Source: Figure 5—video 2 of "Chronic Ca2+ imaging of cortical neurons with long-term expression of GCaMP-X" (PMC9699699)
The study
The authors compare the conventional calcium sensor GCaMP with a redesigned version, GCaMP-X, during long expression in mouse cortical neurons, in culture and in living mice. They look at calcium activity, cell shape and where in the cell the sensor sits (cytosol or nucleus).

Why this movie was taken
It is the conventional-sensor recording of a pair; a companion movie shows GCaMP6m-XC. Adult wild-type (C57BL/6J) mice received an AAV carrying GCaMP6m under the neuronal Syn promoter in the primary somatosensory cortex (barrel field), and were imaged through a cranial glass window by two-photon microscopy 8 weeks after injection. No whisker stimulus is described for this recording. Single greyscale panel: GCaMP6m fluorescence, brighter when calcium rises. Layer 2/3, 150–250 µm under the pia; 512 × 512 pixels, 300 × 300 µm (about 0.6 µm per pixel). Acquired at 7.4 Hz, played at 6× speed; whether every acquired frame is kept is not stated. No printed clock or scale bar.

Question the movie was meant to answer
What spontaneous calcium activity, if any, do the labelled neurons show at this time after injection, and does it differ between cells according to where the sensor sits within them?

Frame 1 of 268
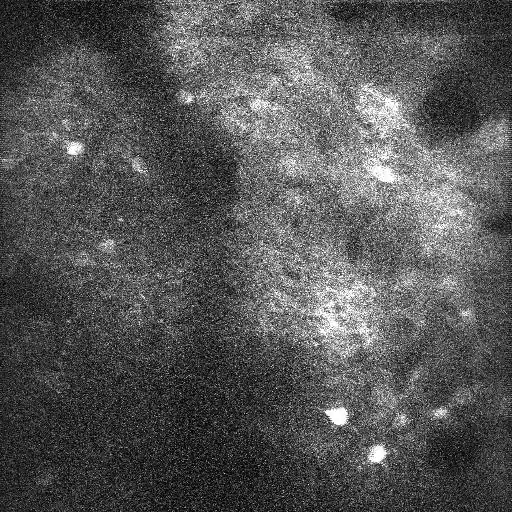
Layer 2/3 of barrel cortex is a dense network of mostly excitatory pyramidal neurons, held in check by local inhibitory cells. Without a whisker stimulus, these neurons normally fire sparsely. Each spike opens voltage-gated calcium channels, and pumps and buffers then clear the calcium, so a soma carrying GCaMP6m should brighten quickly and fade over about a second. Healthy expressing cells usually keep the sensor in the cytosol and look like rings around a dark nucleus. Other work shows that the sensor's calmodulin part can disturb L-type channel signalling, and that long expression lets GCaMP enter the nucleus, where it is linked to abnormal calcium dynamics and poor cell health. The recording tests whether such cells still signal.

Eight weeks after injection, only a few somata stand out, including a close pair about 10–12 µm across, one tapering as if into a dendrite. They are filled throughout with no dark nucleus, which suggests nuclear sensor, although saturation could hide a ring. Around them, labelled dendrites and axons form a patchy neuropil haze with few resolvable ring-shaped cells. The dark bands and round gaps are probably blood vessels. One frame cannot separate high resting calcium from abundant sensor; only change over time can.

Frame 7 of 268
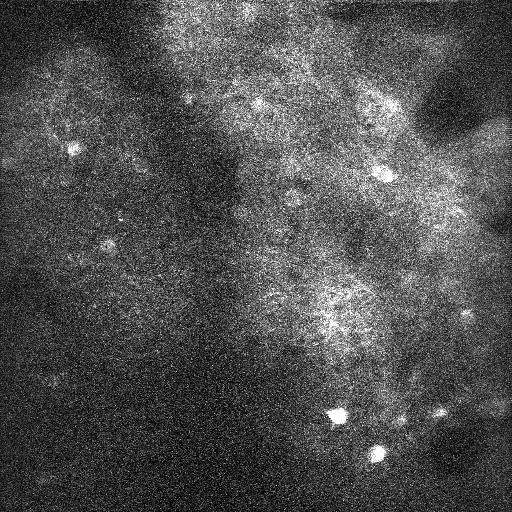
The filled somata keep most of their signal over roughly 0.8 s (if every acquired frame is kept). The close pair and the bright cell across the dark vascular band show no clear rise-and-decay, the signature expected from a spike burst. A large GCaMP6m transient starting here should have shown at least its onset. That fits silence between sparse events, but also sensor that is chronically calcium-bound or cells with impaired signalling. The pair is near saturation, so a further rise could be hidden.

The network is instead losing signal: the dense neuropil dims by about 9%, and the bright cell across the band by a similar amount. Calcium clearing after activity just before the recording, early bleaching or settling tissue could each explain that, and no population rise is evident.

A small soma in the central neuropil now stands out as a rounded, perhaps ring-like profile, hinting at cytosolic sensor. Its mean signal does not rise, so this is probably a small focal shift and not a calcium transient.

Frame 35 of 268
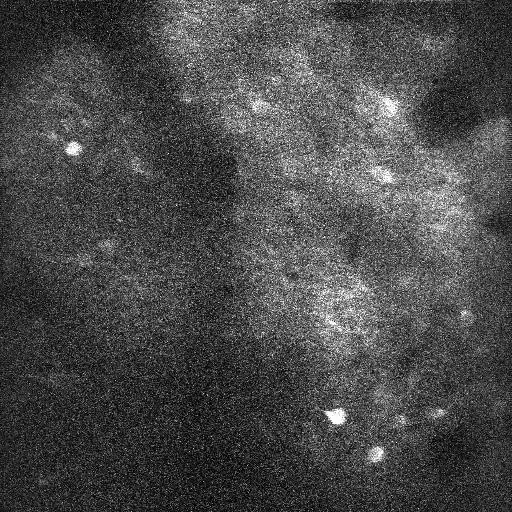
The filled soma across the vascular band brightens, but the rise is tied to tissue movement, so it is only a possible calcium transient. It first dims by about a fifth, then over about 3.8 s of interval (if every acquired frame is kept) jumps within one frame, just as a movement smear ends, to a level above its earlier one. It is still bright about 1 s later, at the end. A burst of spikes opening voltage-gated calcium channels would explain a lone rise, and its neighbours recover much less in the same step. A soma settling into better focus after the movement would also explain a step with no decay.

The network keeps losing signal in the first second: the dense neuropil dims by about another tenth, and a small soma beside the dark gap near the close pair fades by about a fifth. The partner of the tapered cell also drops out of saturation and stays lower, perhaps clearing calcium, though bleaching or drift could contribute. The tapered cell stays near saturation. The elongated soma in the dense neuropil fades unevenly, partly in the smeared frames, and the central ring-like cell blurs away again.

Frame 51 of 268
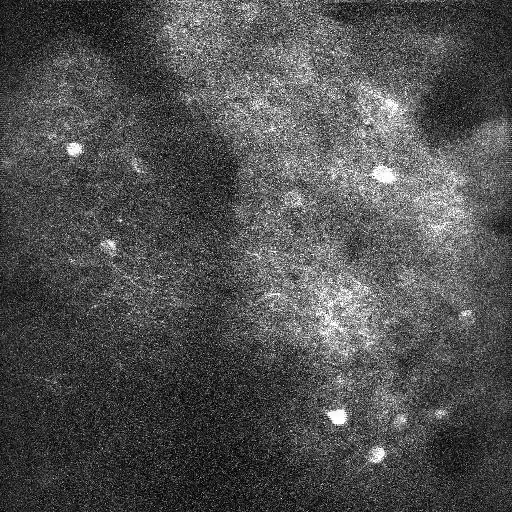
The elongated soma in the dense neuropil is probably having a calcium rise. Within about 0.4 s (if every acquired frame is kept) it goes from patchy and dim to a bright, filled profile, and it stays there for roughly 1.8 s without clear decay. That fast onset suits a spike burst opening calcium channels. The plateau suggests continued firing or slow clearance, perhaps slower still if the sensor lies in the nucleus, where calcium changes usually lag the cytosol.

Focus shift remains a rival. The central ring-like cell reappears and fine neurites sharpen near another dim soma that becomes clearer, while a soma higher in the neuropil fades. The elongated cell's change is larger and starts before the ring cell is distinct, which favours calcium.

The soma across the vascular band stays bright, so its suspected transient still lacks a decay; a brief burst now looks less likely than sustained calcium or refocusing. The tapered cell remains near saturation, and its partner shows no lasting change.

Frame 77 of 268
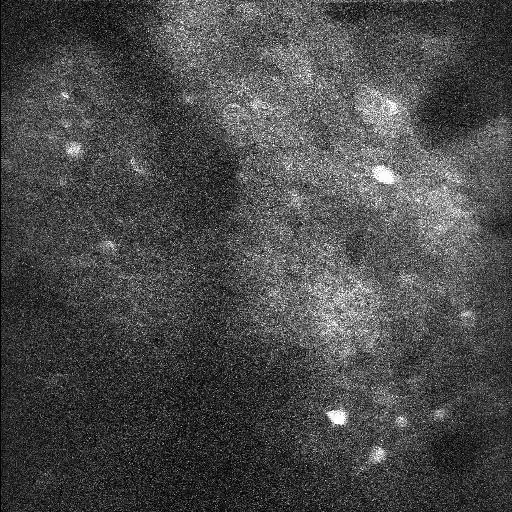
The elongated soma in the dense neuropil holds its high signal for another 3.5 s (if every acquired frame is kept), apart from one motion-smeared moment. With more than 5 s of plateau, a single brief burst now looks unlikely. Sustained firing, slow clearance or a cell settled into better focus could each explain it, and saturation could hide smaller changes.

The filled soma across the vascular band dims sharply with that smear, partly recovers, then dims again over the last second, when the tissue moves once more. Both falls coincide with movement, so they do not yet show calcium being pumped out. The dimmer soma below it brightens over the second after the smear and fades again by the end, a possible brief transient.

Above the filled soma, a thin branched neurite about 40 µm long brightens over roughly 0.3 s and fades over about the same time, leaving a small spot. That pace would suit a dendritic or axonal calcium transient, although a focal shift remains possible because the central ring-like cell sharpens at about the same moment. Faint rings now emerge in the upper neuropil, probably cells with cytosolic sensor.

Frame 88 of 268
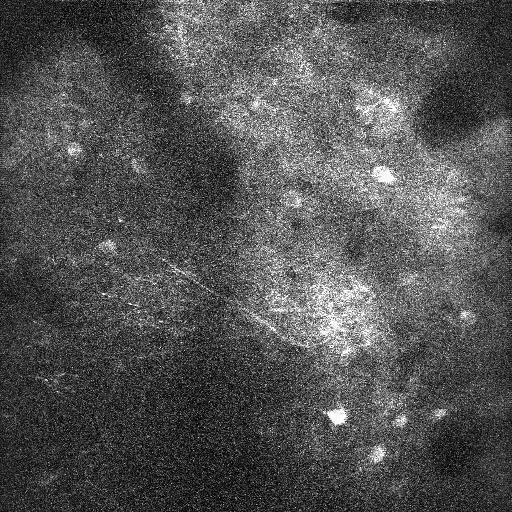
The neuropil is probably having a shared calcium event, the first convincing one here. For over 1 s (if every acquired frame is kept) it only flickers. Then, within about 0.3 s, the dense central patch brightens, with smaller rises in the upper and right-hand neuropil. A straight, thin process about 100 µm long, probably an axon, lights up across the vascular band, along with finer neurites beyond it. Spikes invading axons, or synaptic input to dendrites, could produce such a fast, widespread rise. A focus shift could reveal the long process, but would less easily brighten several regions together.

The central ring-like cell emerges at the same moment, so its earlier appearances may have been activity rather than motion alone. The filled somata do not clearly join: the one across the vascular band has dimmed further, supporting slow calcium clearance, while the elongated one and the tapered cell stay bright. That could mean weak responsiveness, although near saturation hides small rises and nuclear calcium may lag.

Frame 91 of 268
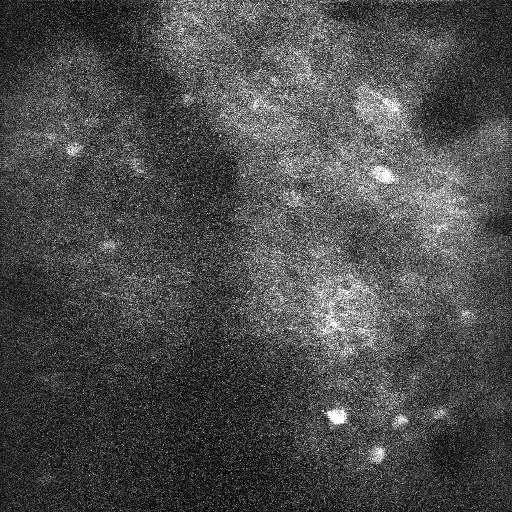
The shared neuropil signal is already fading, at a pace that could be calcium clearance. The dense patch holds for one frame, then loses most of its rise over about 0.3 s (if every acquired frame is kept). The long process crossing the vascular band loses about two-thirds of its signal in one frame, about 0.14 s, and leaves a faint trace. That is fast, but it does not rule out calcium: the related sensor GCaMP6f releases calcium with a half-time of about 63 ms at body temperature (PMC5138832), and GCaMP6m is expected to be somewhat slower.

As that process fades, a thick branched process, probably a dendrite, lights up in the dense neuropil, and a forked neurite lights up beside the filled soma across the band. Each appears within one frame and fades over the next two. A sudden rise with a slower fall suits calcium entering and being pumped out better than tissue drifting through focus, which should be more symmetrical. Tissue movement does smear the later frames, so it contributes.

The central ring-like cell weakens too, while the elongated and tapered somata stay bright, giving no sign of a matching transient.

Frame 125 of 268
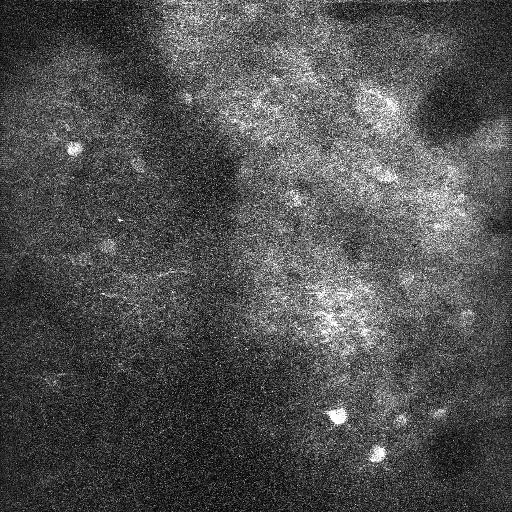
A single neuron probably fires near the far edge of the neuropil, the clearest event so far. Within one frame, about 0.14 s if every acquired frame is kept, a whole set of branches spanning roughly 135 µm lights up, converging on a bright crescent-shaped body beside the small far-edge soma. The tissue around the branches does not change, which a focus shift could not easily do. Spikes spreading back through a dendritic tree would explain such simultaneous calcium entry. The branches lose half their signal in about 0.3 s, some of the thinnest much of it in one frame, and the body fades more slowly. Thin processes here can therefore clear calcium very fast. The small soma alongside then stays brighter for about 2 s, with a brighter rim that hints at cytosolic sensor.

The elongated soma is finally dimming. It stays bright for another 1.5 s, falls over about 1.2 s and remains low for nearly 2 s. Elevated signal for about 8–9 s suggests prolonged firing or impaired clearance, not a brief burst.

A short beaded process in the upper neuropil also flashes and fades by half in about 0.3 s. The soma across the vascular band brightens again, so its earlier dimming was not lasting clearance. The tapered cell stays near saturation.

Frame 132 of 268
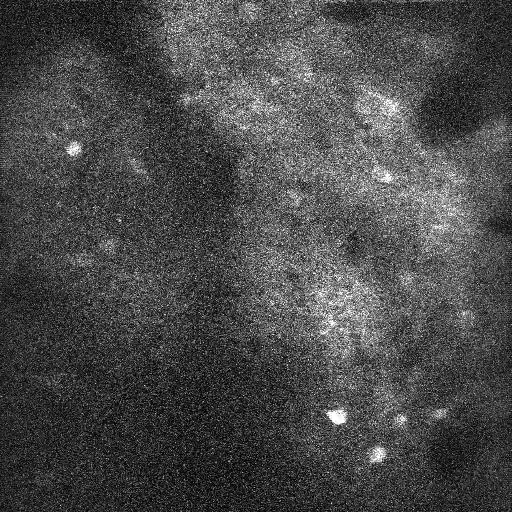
The neuropil is probably coming down from a second shared calcium event. The dense central patch and the lateral patch stay bright for about 0.3 s, then dim progressively over the next 0.7 s (if every acquired frame is kept). Fine neurites across the vascular band disappear over the same period. That pace suits calcium being pumped out of axons and dendrites while GCaMP6m slowly releases it. Loss of fine texture means a small focus shift may also contribute, and the rise is not in this interval.

The filled somata do not follow. The soma across the vascular band, the tapered cell and its partner keep nearly constant signal, which argues against a general loss of illumination. Their steadiness fits calcium or sensor levels uncoupled from local activity, although saturation could hide changes in the tapered cell.

The elongated soma shows no clear new transient. My earlier use of the neighbouring neuropil as a focus control was weak, because that neuropil was probably active itself.

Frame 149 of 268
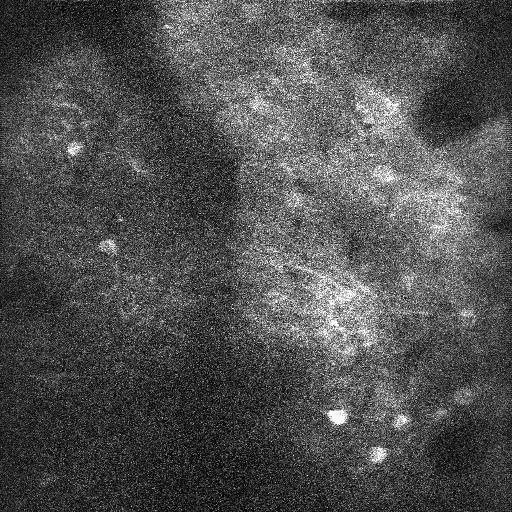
The neuropil is probably entering a third shared calcium rise, again mixed with tissue movement. After about 1.5 s of modest fluctuation, the dense central patch brightens over the last 0.8 s (if every acquired frame is kept), and the lateral patch and the neuropil across the vascular band gain signal too. Synchronous synaptic input or spiking in local axons could drive such a spread. At the end, though, a roughly 60 µm neurite and a thinner straight process sharpen, a dim soma emerges beside the dark gap near the close pair, and the filled soma across the vascular band loses its compact outline. That exchange suggests a new focal depth contributes.

A small soma beside the close pair strengthens unevenly and stays brighter, possibly a calcium rise. The dimmer soma across the vascular band brightens, fades and returns, with its edge sometimes clearest; that could be activity or refocusing. The tapered cell remains near saturation and its partner nearly steady, so neither visibly follows the neuropil.

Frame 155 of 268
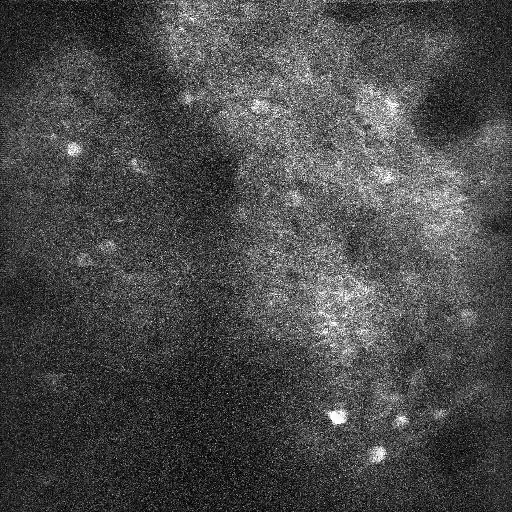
The third neuropil rise ends quickly, and its speed alone cannot say whether calcium or focus is responsible. The dense central patch stays bright for about 0.14 s, then loses most of its rise in a single frame interval (if every acquired frame is kept). The 60 µm neurite crossing it dims in two steps and leaves a faint trace. Thin branches of the cell that lit up earlier near the far edge lost signal about as fast while the tissue around them was unchanged. Calcium leaving fine axons and dendrites could therefore produce this fall.

The somata point to movement as well. Across the vascular band, the dimmer soma fades while a second faint soma appears just beside it and persists, and the filled soma above regains its compact outline. The soma beside the dark gap near the close pair fades. Such exchanges suit a new focal depth better than separate transients, so a real but small shared event on top of movement is likely. A short thin process in the central neuropil appears in only one frame.

The tapered cell stays near saturation and its partner shows no clear transient.

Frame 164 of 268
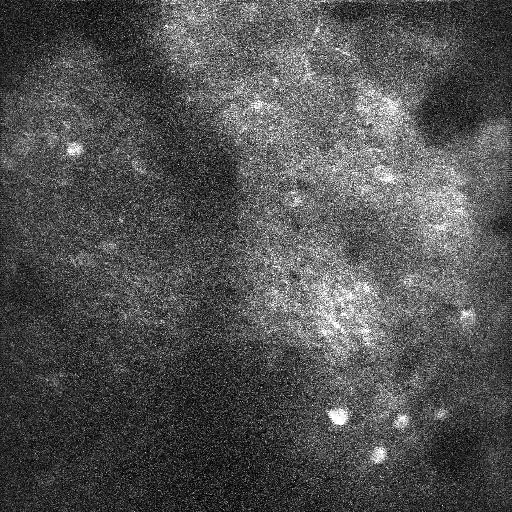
The neuropil is probably starting another shared calcium rise, though slippage of the focal plane again clouds it. After about 0.8 s of modest fluctuation, the dense central patch and the lateral patch brighten over the last 0.4 s (if every acquired frame is kept), and the neuropil across the vascular band gains a little. Two thin neurites in the upper neuropil appear together and last at least two frames. They could be axons or dendrites carrying calcium, or simply processes moving into focus; their decay would help decide.

The small soma near the far edge of the neuropil, which had a probable transient earlier, strengthens at the end, perhaps the onset of a second. Across the vascular band, the two faint neighbouring somata fade over roughly a second, slow enough for calcium clearance but also compatible with drift. The filled soma above them, the tapered cell and its partner show no clear transient, so they still do not visibly follow the neuropil.

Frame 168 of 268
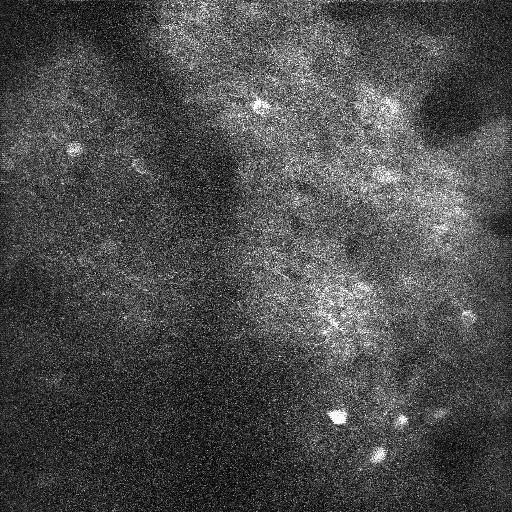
A soma in the upper neuropil beside the vascular band is probably starting a calcium transient. It stays faint for about 0.3 s, brightens within one frame interval, about 0.14 s, and is still bright one frame later (if every acquired frame is kept). A spike burst opening calcium channels could cause that abrupt onset, but the decay has yet to be seen. Focus is still a rival, because fine neurites and a short curved profile across the vascular band sharpen in the same step.

The shared neuropil rise I suggested does not build: the dense central patch dims modestly over about 0.5 s, a pace that fits calcium clearance. The two thin upper neurites lose most of their signal in the first frame interval. Fine processes can clear calcium that fast here, so this does not tell calcium from a slip in focus. The small soma near the far edge weakens by the end, leaving a second transient unsupported. The tapered cell and its partner stay bright, while the filled soma across the vascular band dims slightly.

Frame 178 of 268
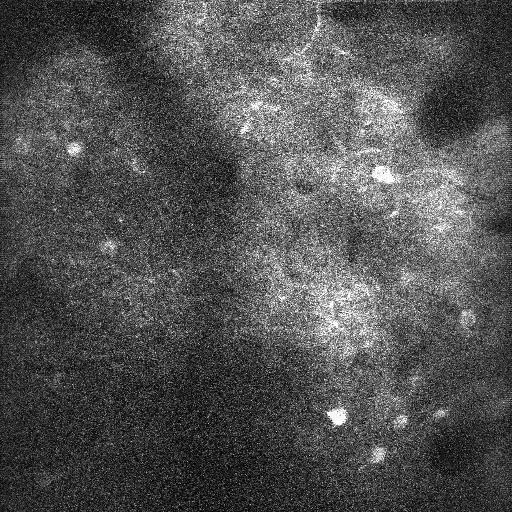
The upper soma beside the vascular band completes a calcium transient, the clearest in a single soma so far. After its first rise it jumps again within one frame to a compact, nearly saturated profile about 12 µm across and holds for two frames (if every acquired frame is kept). It then drops to an intermediate level, and is back near baseline about 1.2 s after the peak. A fast rise and a slower, staged fall suit a spike burst followed by pumping and sensor release. Tissue movement smears the frames just after the peak and bead-like fragments appear nearby late on, so the shape of the decay is uncertain.

The elongated soma in the dense neuropil is starting a second rise. It strengthens gradually over about 1 s, then jumps to a bright, filled profile within the last 0.3 s. Accelerating firing would fit, and a repeat in the same cell suggests it can clear calcium and respond again, though abnormally slowly the first time. A long curved neurite and a short arc sharpen in the same step, so a focal shift may contribute.

Across the vascular band, the filled soma brightens and partly fades while a dimmer soma emerges. The far-edge soma shows a rim around a darker centre. The tapered cell stays near saturation.

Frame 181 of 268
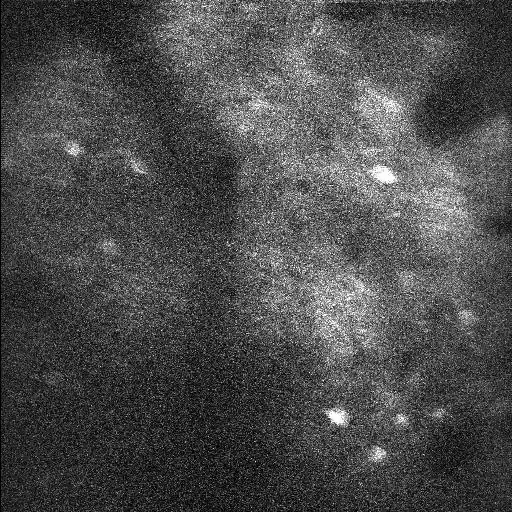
The elongated soma keeps its calcium signal high while the network around it quiets, so its second rise looks real. It stays bright and filled for about 0.4 s (if every acquired frame is kept), even as the short arc above it fades and partly returns and the upper curved neurite fades away. My concern that a focal shift produced its jump is therefore weaker, though saturation could hide further change and the decay has not been seen.

The dense central neuropil dims stepwise over the same interval, a pace that fits calcium being cleared from axons and dendrites. Fine texture is lost too, and several somata look smeared at the end, so movement contributes.

Across the vascular band, the filled soma and the dimmer one below it weaken while a short oblique neurite between them strengthens in the last frame, more likely refocusing than opposite calcium changes. The far-edge soma's rim blurs. The tapered cell remains near saturation, with no visible transient.

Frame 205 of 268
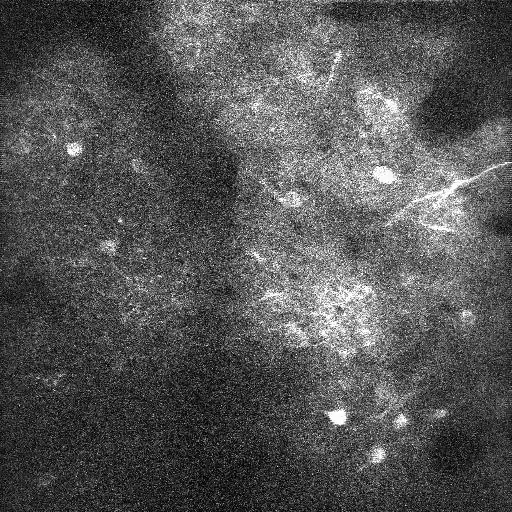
The local network enters another shared calcium rise, and a dendrite leads it. A branched process at least 80 µm long in the lateral neuropil lights up within one frame about 0.4 s before the end (if every acquired frame is kept). The dense central patch starts one frame later and is about 20% brighter by the end. The same branch had flashed faintly about a second earlier. Back-propagating spikes or strong synaptic input could fill this dendrite with calcium just as the surrounding axons and dendrites become active.

The central ring-like cell brightens after the dendrite, along with a thin process. The fine pattern of the neuropil differs from the earlier event with the long process, which argues against tissue simply returning to the same focal depth. Several somata do sharpen, so some refocusing remains likely. The decay should help decide.

The elongated soma stays bright for most of 3.2 s, dipping near the time when the arc above it sharpens, so a focal shift may cause that dip. Its second rise is thus another slow plateau, consistent with prolonged firing or poor clearance. The tapered cell remains near saturation; its partner brightens slightly with the network.

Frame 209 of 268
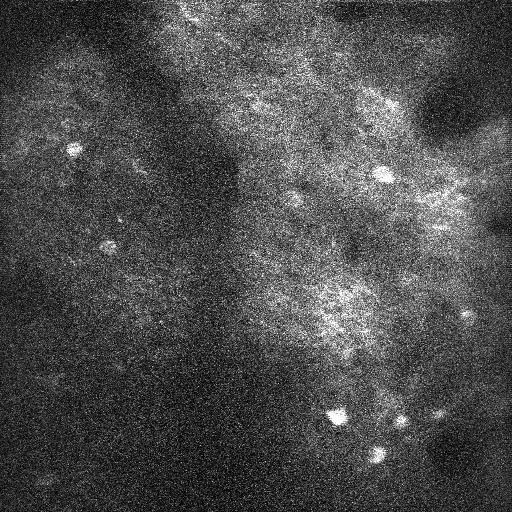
The local network peaks and comes down from its shared event, which looks like real calcium. The dense central patch gains a little more, stays high for about 0.4 s (if every acquired frame is kept), then loses about two-thirds of its rise in the last frame. That step is abrupt, but the image does not smear as it does in earlier movements, and fine axons and dendrites can clear calcium quickly here. The branched dendrite fades more gradually, down to about a third of its peak over 0.5 s, as pumps clear calcium and GCaMP6m releases it.

The central ring-like cell is brightest just after the start of the interval, with a rim around a darker centre, then fades with the network. It probably holds cytosolic sensor and takes part in the event, though it has also come and gone with focus. The elongated and tapered somata stay bright and do not visibly follow, although saturation could hide changes.

Focus still contributes: a straight neurite appears in the upper neuropil late in the decay as a short one nearby fades, and a small branched process across the vascular band comes and goes.

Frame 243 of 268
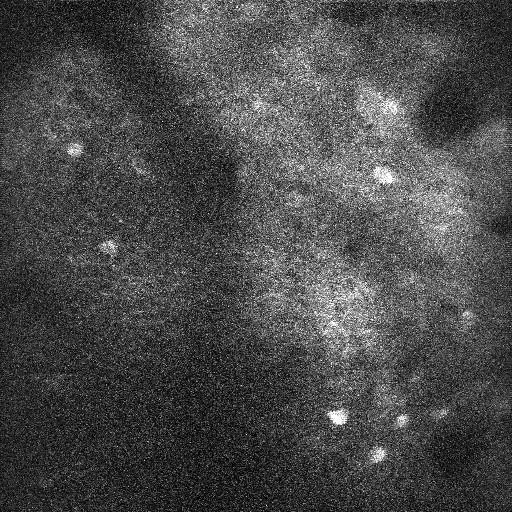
The small far-edge soma gives a brief calcium transient while the network is otherwise mostly quiet. About 3 s into the interval (if every acquired frame is kept) it brightens within one frame, mainly along one rim, and is back near its earlier level about 0.6 s later. Its bright rim suggests cytosolic sensor. The dense neuropil rises by about a tenth in the same frame and fades within 0.3 s, so a small network event may accompany it. The upper soma beside the vascular band also brightens for about half a second early on, perhaps a second small transient, although movement ends it.

The elongated soma does not hold its second plateau steadily. It sags from the first second onward and falls about two-thirds of the way toward its dim level nearly 4 s in, then partly recovers. Calcium clearance or slow drift could explain the sag, so this rise is less like a flat plateau than the first.

The central ring-like cell keeps changing without a matching neuropil rise: it persists after the event, weakens, becomes a compact spot, then fades to a faint rim. That favours focal movement in part of its signal. The tapered cell remains near saturation, with no visible transient.

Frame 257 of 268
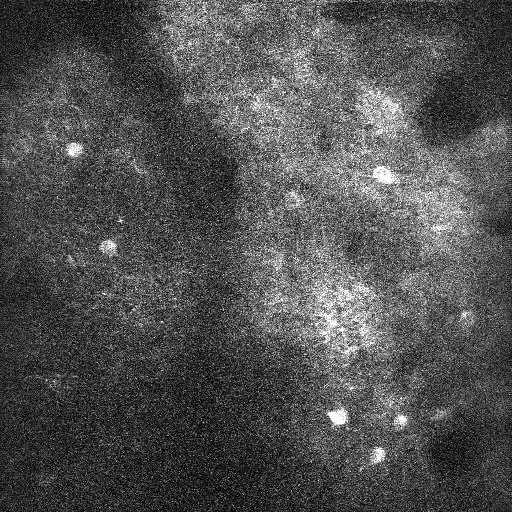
The local network is probably starting another shared calcium rise. After about 1.6 s of modest fluctuation, the dense central patch brightens within the last 0.3 s (if every acquired frame is kept), and the central ring-like cell strengthens slightly with it. Synaptic input with spiking could do this, but several somata on both sides of the band recover from a dim moment at the same time, so refocusing contributes.

Focal movement is clearer mid-interval: the dimmer soma across the band fades as its neighbour appears, then both changes reverse. A short neurite in the lateral neuropil flares and fades gradually over about 0.7 s. A thin process at the edge of the vascular band appears in one frame and loses about two-thirds of its signal over the next 0.3 s. That fast rise and slower fall suits local calcium entry and clearance.

The elongated soma returns to its full plateau brightness within about 0.3 s near the start, having sagged before. That could be renewed firing, or the cell coming back into focus, and it leaves the slow second rise unresolved after nearly 11 s. The tapered cell stays near saturation.

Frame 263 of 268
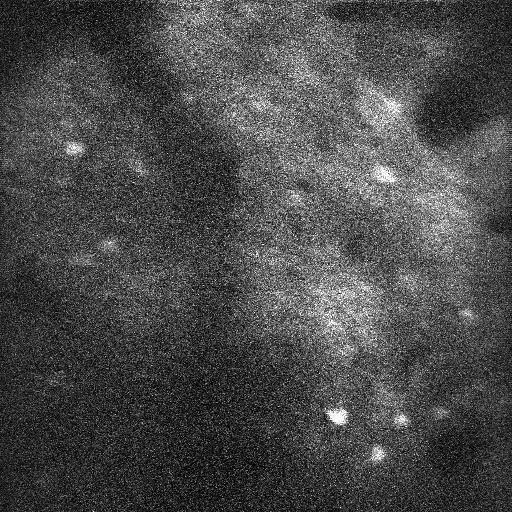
The shared rise peaks briefly and then ends with tissue movement. The dense central patch stays bright for about 0.4 s (if every acquired frame is kept). During that time the filled soma and the dimmer soma across the vascular band, and the close pair's partner, are bright too, and the dimmer one reaches its highest level of the recording so far. Activity shared by neuropil and somata would look like this, but so would tissue passing through its best focus. The patch then drops at the next frame and dims further over roughly 0.3 s. Fine texture and soma edges blur in the same step, so movement probably drives much of the fall and weakens my reading of a network event.

The central ring-like cell shows its clearest rim around a darker centre just before the drop, supporting cytosolic sensor, then fades to a faint smudge. Across the band, the filled soma and the dimmer one fade together, while the dimmer soma's neighbour reappears as a smear. A thin neurite above them appears for only two or three frames.

The elongated soma weakens in the last frame, but amid this general loss that is not yet convincing clearance. The tapered cell remains near saturation.

